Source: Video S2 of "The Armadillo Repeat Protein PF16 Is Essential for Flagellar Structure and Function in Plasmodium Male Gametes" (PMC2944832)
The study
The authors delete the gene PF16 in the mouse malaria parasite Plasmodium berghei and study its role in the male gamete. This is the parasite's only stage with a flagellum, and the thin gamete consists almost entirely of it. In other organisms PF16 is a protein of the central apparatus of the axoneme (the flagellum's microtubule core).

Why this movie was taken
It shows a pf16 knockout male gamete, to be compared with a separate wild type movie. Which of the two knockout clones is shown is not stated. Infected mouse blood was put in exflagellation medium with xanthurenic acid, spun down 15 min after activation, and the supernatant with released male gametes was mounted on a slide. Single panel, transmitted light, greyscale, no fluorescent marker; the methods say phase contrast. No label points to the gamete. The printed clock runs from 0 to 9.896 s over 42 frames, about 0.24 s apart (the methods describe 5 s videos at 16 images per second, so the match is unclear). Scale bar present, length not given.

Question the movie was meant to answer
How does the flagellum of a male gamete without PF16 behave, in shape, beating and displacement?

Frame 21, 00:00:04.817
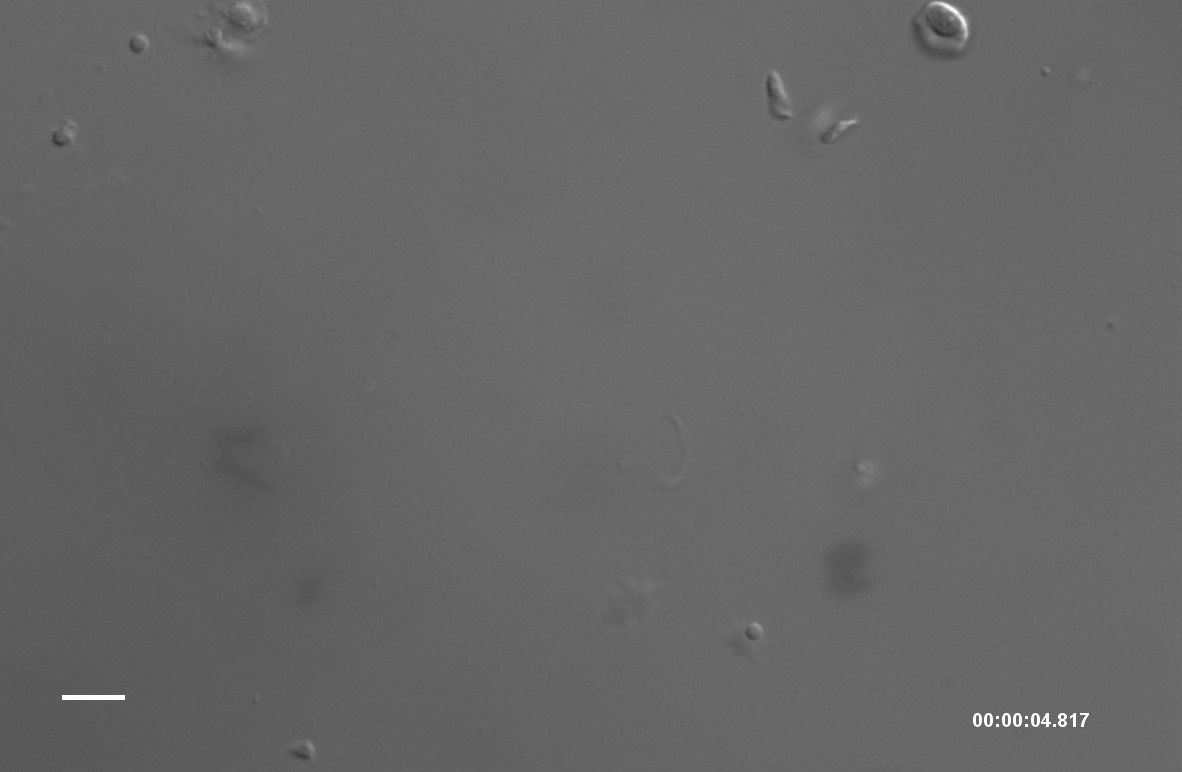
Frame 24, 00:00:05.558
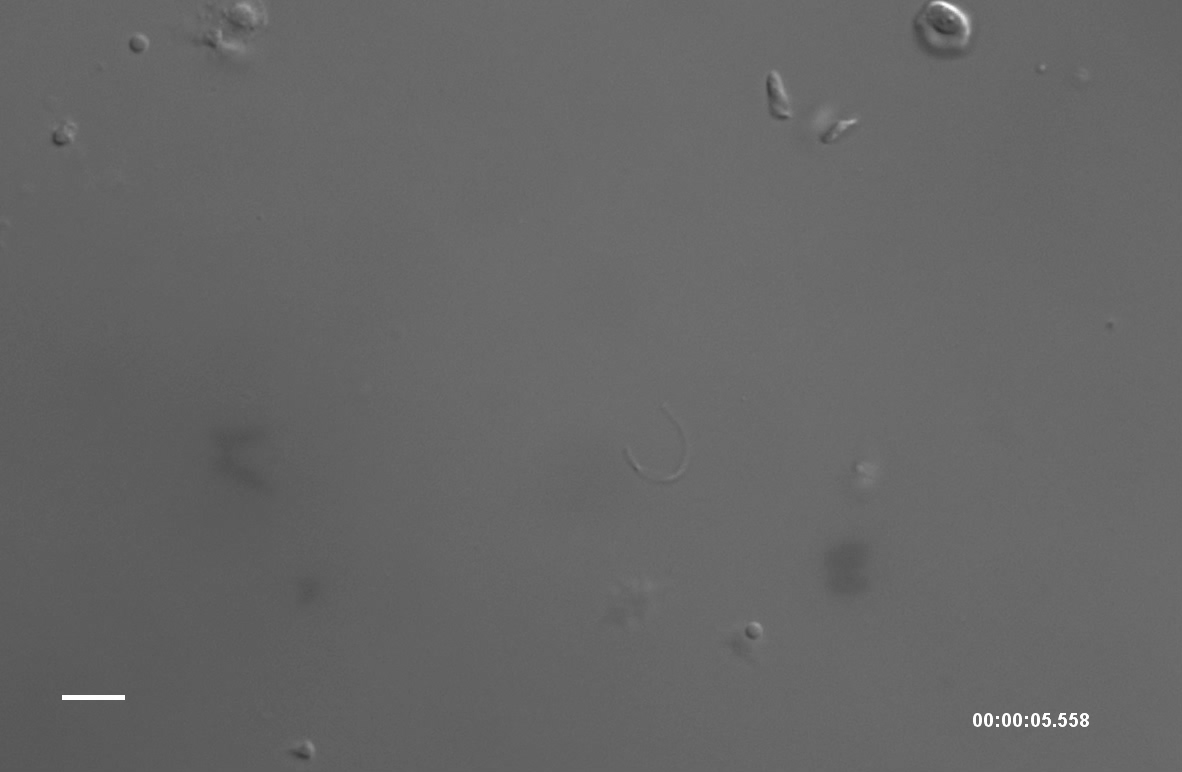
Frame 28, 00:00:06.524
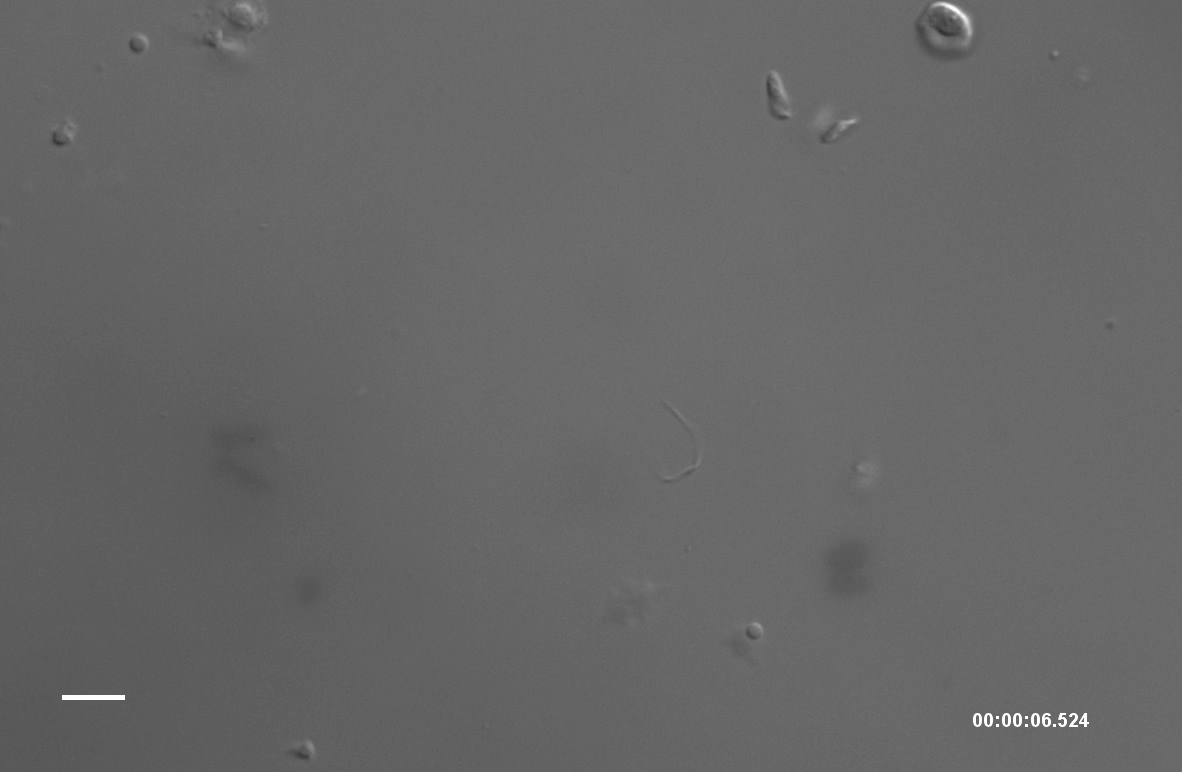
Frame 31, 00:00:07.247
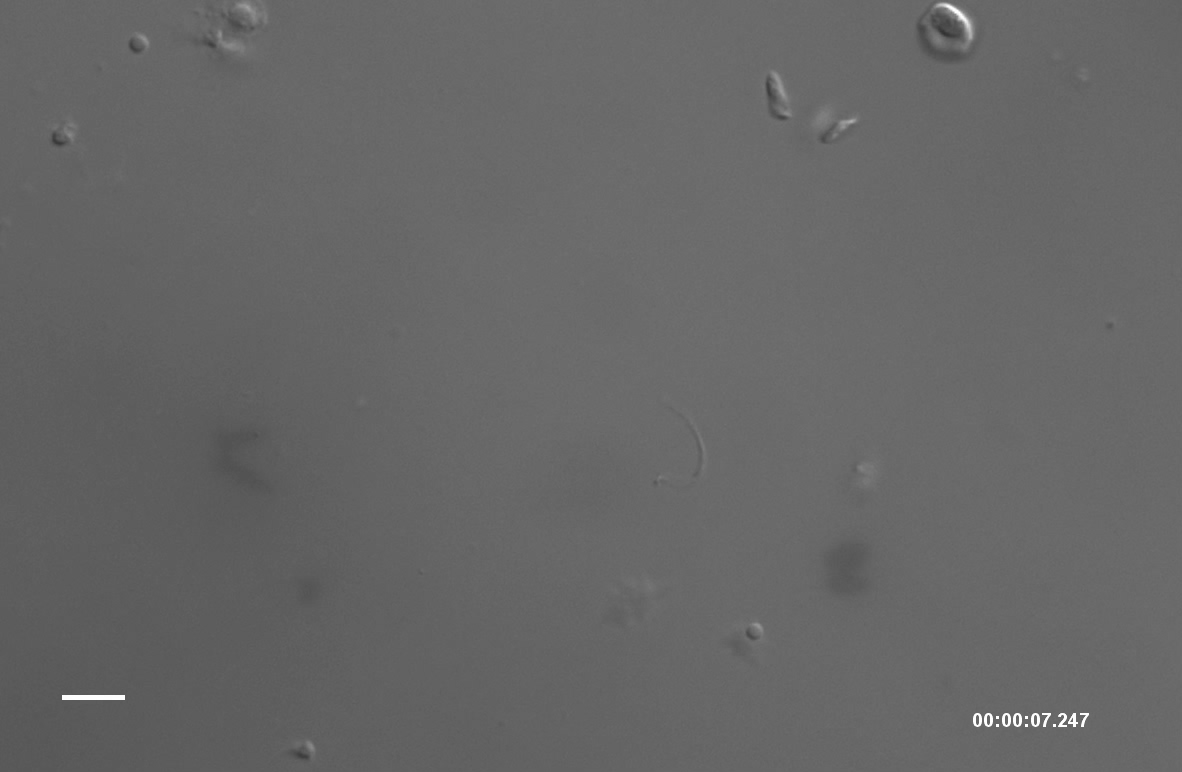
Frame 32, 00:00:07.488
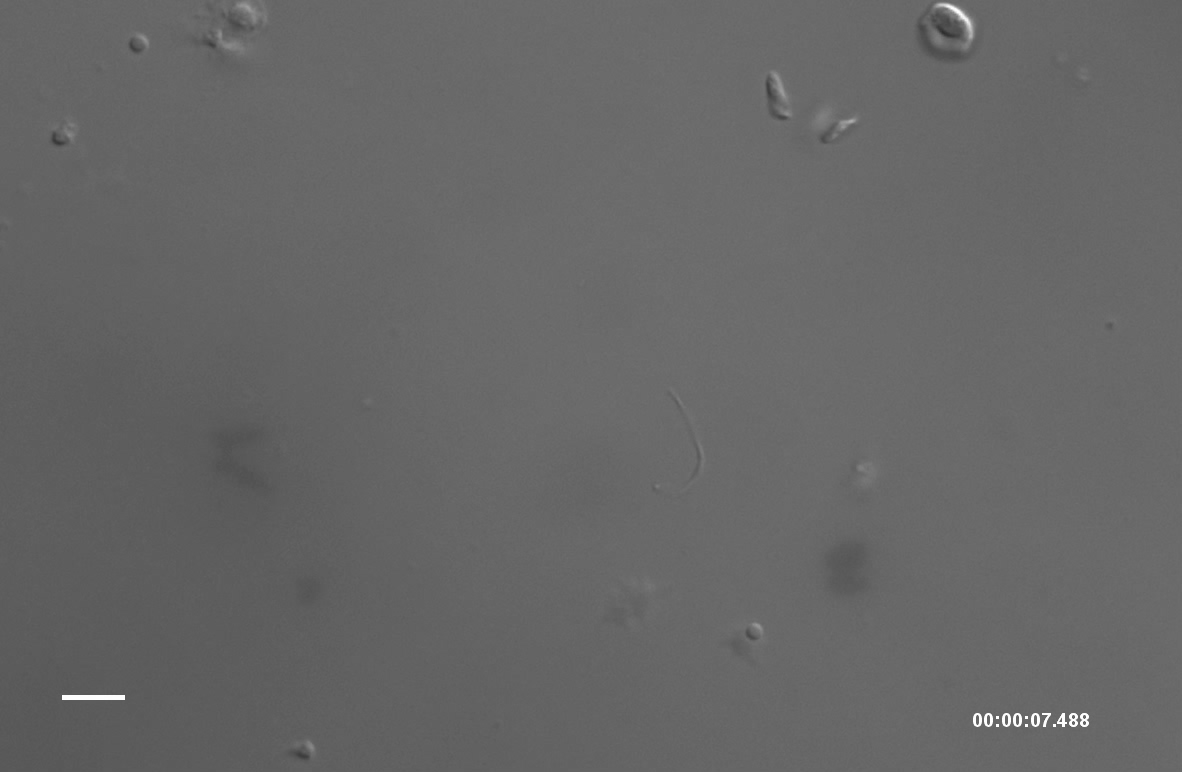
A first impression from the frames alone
A sharp corner may travel along the flagellum over about 0.7 s without PF16. Seen: the upper tip stays nearly still from 6.283 to 7.006 s while the most angular point moves away from it. The apex is near mid-flagellum in frame 27, lower in frame 28 and lower again in frame 29 (near right angle). In frame 30 only a hook near the lower tip remains. The shift is roughly half a scale bar, in one direction. The notes treated the corner as held and then relaxed; with the upper tip as reference it looks more like slow propagation. Inference: dyneins without PF16 may still pass a localized bend along the axoneme, slowly and without starting an opposing bend behind it. Tilt of the lower limb (faint, with a dot, in frame 27) could mimic part of this, and sampling at 0.24 s could alias a faster wave.

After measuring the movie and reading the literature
Corner's apparent travel cannot be settled
In one mutant malaria male gamete the sharpest bend does sit lower in each of three successive frames, but other bends are present just before and after, and the movie is too slow and too flat to tell a moving bend from several different ones.

The question was whether a sharp corner travels slowly along the flagellum of a male gamete without PF16. One gamete and one sequence (frames 27-29, with a hook in frame 30) bear on it. Faster imaging, depth and a second knockout cell are needed and were not available, so the mechanism is untested.

The appearance is real. After background removal the strongest bend is high in frame 27, lower in frame 28 and a near right angle lower still in frame 29, while the upper tip hardly moves. Hand polylines place it 47, 74 and 86 px from the upper tip; my single automatic trace gives 44, 79 and 81.

My first report took the last two values as a standstill and rejected travel. That does not survive. With tips, waypoints and smoothing perturbed, frame 28 shifts between about 61 and 78 px and the last step becomes +18.5 px (5-95%: +7 to +27), while the first is no longer distinguishable from zero. The medians even continue downward or level to frame 33. Equal-step travel also fits the length hidden by tilt for half of the position sets tried. A travelling bend is therefore not excluded.

Nor is it shown. A lower bend is already there in both preceding frames: in all 60 perturbed traces of frame 25 and 93% of frame 26, which also has an upper bend. Frame 30 has both a bend at 81-102 px and the terminal hook. With several bends present, linking the strongest one across frames is a choice. The paper plots mean beat rates of about 4.5 and 5.5 per second for the two clones, whereas one frame per 0.24 s resolves about 2; that this cell beat so fast is inference. Parts of the flagellum are also tilted out of focus.

I favour different bends of an undersampled beat (about 60%) over slow travel (about 22%). A fixed bending site is weaker than I first wrote: 7 of 10 frames, but 7 of 14 when the span is widened, and unstable under perturbation. The reader's 'no opposing bend' is not established; S shapes occur by eye in four other frames. The wild-type movie, one gamete, was viewed but not traced and is also too slow.

The source paper reports an abnormal, slower beat and mostly incomplete central pairs, without bend tracing. Slow waves are known in this gamete. What is left as new is one unresolved three-frame sequence.

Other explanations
1. A bend that really travels slowly from the upper to the lower region: about 22%, raised from 8%. For: the order and the positive 28-29 step above; the lower bend in frames 25-26 could be an earlier bend of a train; equal-step travel fits the hidden-length budget in 9 of 18 position sets tried, for example 60, 79, 98 px. A slow beat of about 1 wave/s is known in P. berghei gametes. Against: no regular wave seen; step 27-28 not distinguishable from zero; in the unperturbed positions (44, 79) equal steps do not fit; sampling could alias it.
2. One preferred bending site that sharpens and relaxes: about 8%. For: the 7 of 10 count. Against: 7 of 14, and the perturbed positions spread over 77-103 px.
3. Mostly rotation or tilt of a fixed curved shape: about 10%. For: short contour, faint limb and tip dot. Against: a sharp right angle in focus in frame 29 that is much gentler in frame 30.
Aliasing (Nyquist about 2.07 Hz) is part of the best explanation, not a separate rival.

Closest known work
Nearest, opened: PMC2944832, the source. Same movie; motile pf16 gametes still beat, at reduced frequency and amplitude, so some bend travel is expected. It gives no bend tracing.
PMC4150949 (opened by passages): P. berghei gametes show fast (about 5/s) and slow (about 1/s) waves; same cell, without the pf16 deletion, no bend tracing in the passages read.
PMC7005269 (opened by passages): Chlamydomonas pf18 without a central pair beats under high pressure; different organism and condition.
PMC10309588 (opened by passages): Plasmodium rsp9 deletion, no exflagellation seen; no comparable waveform.
PMC4204823 (abstract only): Spag6-null mouse tracheal cilia beat slower.
Left as new: at most one unresolved sequence of three frames in one cell.

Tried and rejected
Withdrawn: the verdicts 'not supported' and 'not real', the 'standstill' between frames 28 and 29, and the bend fixed at 78.7 +/- 2.2 px. The earlier chord test (-1 to +5 px) varied only the analysis of one trace, not the trace.
First trace: 47, 64, 89 px, which looks like travel; I set it aside because it rounded corners, but it agrees with the perturbed traces in step size.
The synthetic control (7 positions x 5 repeats, within 5 px) used a flat, full-contrast curve with a waypoint on the true line, so it does not certify faint or tilted frames; the real-frame spread reaches about 20 px. Snapped waypoints moved even the sharp frame 25 corner from 77 to 98 px, so the perturbed traces are not clean truth either.
From the lower tip the bend is not fixed: 42, 44, 80, 34, 42, 63 px in frames 25-30.
Frames 5, 6 and 22 traced badly. In frames 8-10 the main bend is 83-88 px from the right tip, but tip identity through frames 12-13 is ambiguous. Lag correlation did not separate slow motion from aliasing. The first wild-type montage followed the clock.

